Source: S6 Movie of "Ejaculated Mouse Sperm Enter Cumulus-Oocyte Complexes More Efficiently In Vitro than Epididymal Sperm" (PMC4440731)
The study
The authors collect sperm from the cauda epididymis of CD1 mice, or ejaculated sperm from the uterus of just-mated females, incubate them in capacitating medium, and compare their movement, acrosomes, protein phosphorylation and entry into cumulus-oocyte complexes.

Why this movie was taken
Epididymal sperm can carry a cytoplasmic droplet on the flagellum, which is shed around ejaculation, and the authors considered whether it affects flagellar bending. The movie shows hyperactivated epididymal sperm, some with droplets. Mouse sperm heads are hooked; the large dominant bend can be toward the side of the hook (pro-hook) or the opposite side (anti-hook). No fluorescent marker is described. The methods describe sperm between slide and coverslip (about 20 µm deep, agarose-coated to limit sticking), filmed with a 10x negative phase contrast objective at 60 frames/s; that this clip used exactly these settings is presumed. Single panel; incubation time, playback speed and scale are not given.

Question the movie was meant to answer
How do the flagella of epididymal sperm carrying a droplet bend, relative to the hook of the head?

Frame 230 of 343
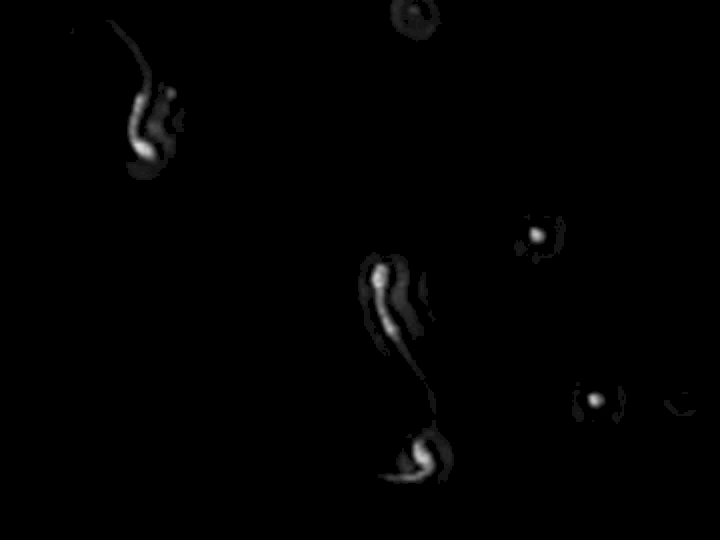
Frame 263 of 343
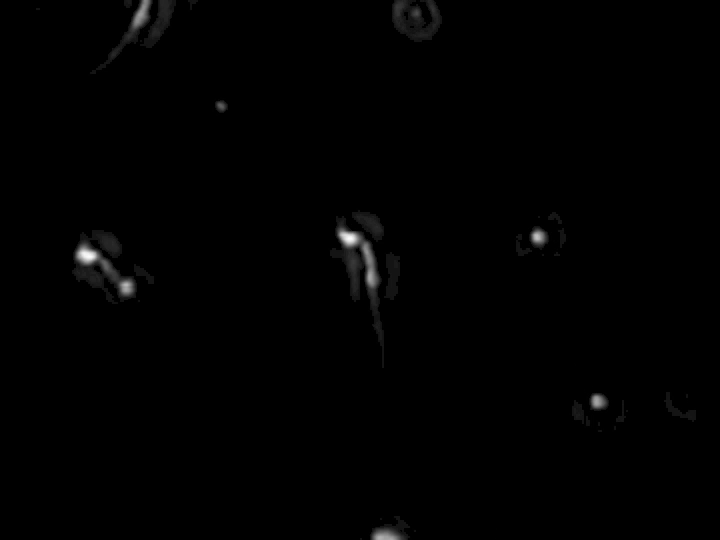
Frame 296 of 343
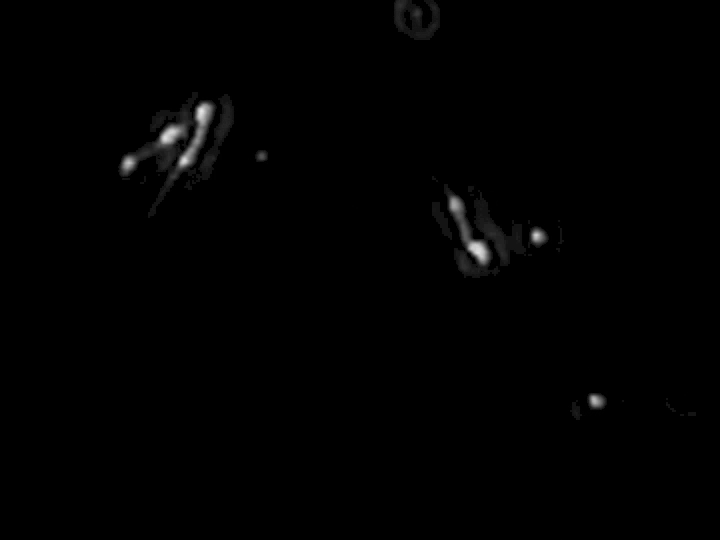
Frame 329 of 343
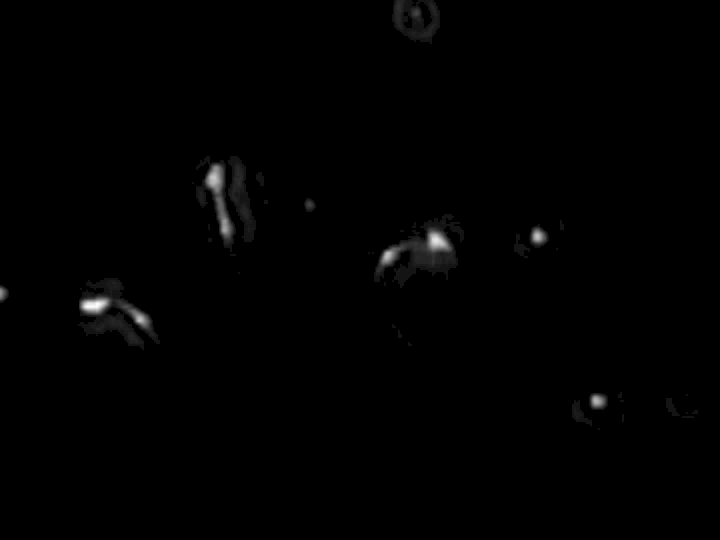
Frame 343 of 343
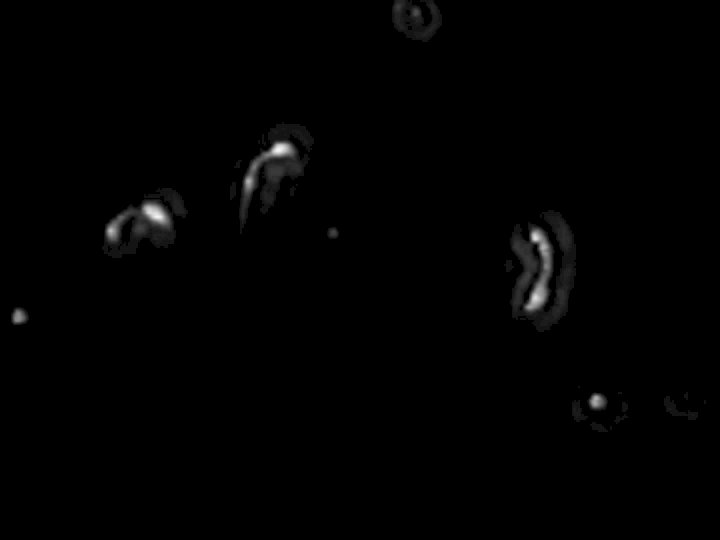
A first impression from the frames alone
The backward-moving carrier does not follow the drift of the loose sphere, so it may really move backward through the fluid. By rough contact-sheet positions, in frames 269-329 the carrier's swelling and the small drifting sphere move almost equally sideways, but the carrier moves about twice as far downward, mostly before 291. A second loose sphere entering at the left edge (328-343) drifts in nearly the same direction as the first. A faster parallel flow at another depth would lengthen both components in proportion, not only the one along the cell's tail direction. Adding ordinary forward swimming worsens the mismatch. Inference: the strongly one-sided midpiece beat may produce net rearward thrust, or local shear or a tail contact may pull the cell. The notes attribute the motion to flow and do not test its direction.

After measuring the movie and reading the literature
One droplet-bearing sperm slides tail-first past drifting debris
In one film, one mouse sperm carrying a cytoplasmic droplet twice moves tail-first relative to a nearby drifting particle within about two seconds and then swims forward; whether it drives itself backward, is carried by uneven flow or is pulled cannot be told.

The test that would settle the cause, tracers at the cell's own place and depth, cannot be run here. What can be said concerns 1 cell in 1 film.

The observation holds. In frames 269-329 the droplet of the carrier entering from the top moves +75,+178 px while the loose sphere moves +81,+89 px, and stuck particles do not move. The midpoint of head and droplet, which removes most of the turning, travels at 73 degrees and the sphere at 48 degrees in frames 270-299, with separate bootstrap ranges. Relative to the sphere the cell slides along its tail at 2.3 px/frame. The slip weakens from 2.9 to 1.3 px/frame by frame 300, becomes forward while another sperm crosses, returns weakly at 317-332, and ends in forward swimming at 6 px/frame. The first reader did not describe this ending.

One parallel flow, only faster at another depth, fits poorly because of the angle. Drifting spheres in S5 run fairly parallel, which supports the reader's premise, though in another sample. A further argument, that carrier and sphere change speed in opposite senses, failed: with independent steps it is not significant.

The cause is open. In both rearward bouts the midpiece flexes with no measurable travelling component (loop areas -0.03 and 0.06), whereas one forward-swimming carrier in the field shows a clear one (0.51, p 0.001). That suggests a cell making little thrust and carried by uneven local flow. Against this, the cell's own short forward bout looks no different from its rearward ones, a second loop measure separates neither cell, and near 30 frames/s the beat may be aliased. The bend is similarly one-sided in backward and forward bouts, so one-sidedness alone does not explain rearward thrust. A consistent head-directed wave was not found, apart from one weak correlation. Contact is plausible for the second bout, when the tail meets the neighbour, but not visible early in the first. Self-propulsion remains possible, since most of the distal tail is unseen.

The scan found no sound repeat in S4 or S5, 0 of 2 movies. The paper uses S6 only to show pro-hook bending; Fig 1 is the design and Fig 3 population averages without head-tail direction. The nearest opened paper, PMC4354980, describes alternating retrograde excursions and transient tethering of mouse sperm; tail-first travel is known in flies (PMC3098850). What is left as new is one sustained tail-first slip of unknown cause.

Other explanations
1. Self-propelled rearward thrust, about 20%. For: slip lies mainly along the tail (-2.3 axial, 0.8 lateral px/frame) and turns to +6.0 forward within a few frames. Against: no consistent head-directed wave. One weak correlation of that sign exists (mid position, frames 306-332, r 0.47 at -1.5 frames), while others there are tipward or near zero lag. One-sidedness of the midpiece bend, the reader's proposed cause, is similar in backward stretches (mean 5.3 and 4.9 px) and forward bout (3.0 px, sd 4.5); the 4.9 stretch (306-332) includes a forward-relative part. The distal tail is mostly invisible, so its thrust is untested.
2. Pull or contact through the tail, about 25%. For: in frames 310-318 the visible tail meets the neighbour's body or droplet, just before the second bout. Against: in the first bout the neighbour approaches from about frame 276 and no contact is visible before about 290. Contact of the unseen tail end cannot be excluded.
3. One parallel flow at another depth, about 5%. Against: 25 deg direction gap; adding head-directed swimming worsens it (inference). The time-course argument against it is not significant.
4. Stage drift, reversed playback, duplicates: excluded by still particles, another cell swimming head-first at the same time, skipped duplicates.

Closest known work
Nearest opened: PMC4354980 (by word search). Mouse sperm in 20 um chambers show alternating forward and retrograde head excursions, and transient tethering to surfaces and other cells. Same: retrograde movement, tethering. Differs: their example has a forward mean path; here the mean path is tail-first over several beats. What is left as new is only this sustained tail-first slip, in one cell, cause unknown.
PMC3098850 (by word search): Drosophila sperm travel tail-first in the female tract, stated as not reported in any other species. Differs: insect, in vivo, many cells (all but 2 of 222).
PMC5134015: model of hyperactivated sperm near surfaces; no match for backward, reverse, negative velocity or retrograde.
Seven searches gave no title or opening on sustained tail-first movement of mouse sperm; older or closed papers were not covered.

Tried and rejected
Withdrawn after checking: the anticorrelation of carrier and sphere as evidence, and any switch from standing to travelling bend within this cell (forward bout n=10, p 0.69). Rejected: stage movement; one-sided midpiece bend as sufficient cause (similar in forward bout); steady pull by the neighbour in the first bout (neighbour approaches). Not usable: another cell at the upper left, frames 118-197, whose head stays out of view. Not run: resistive-force thrust, because the distal tail is invisible and there is no scale.

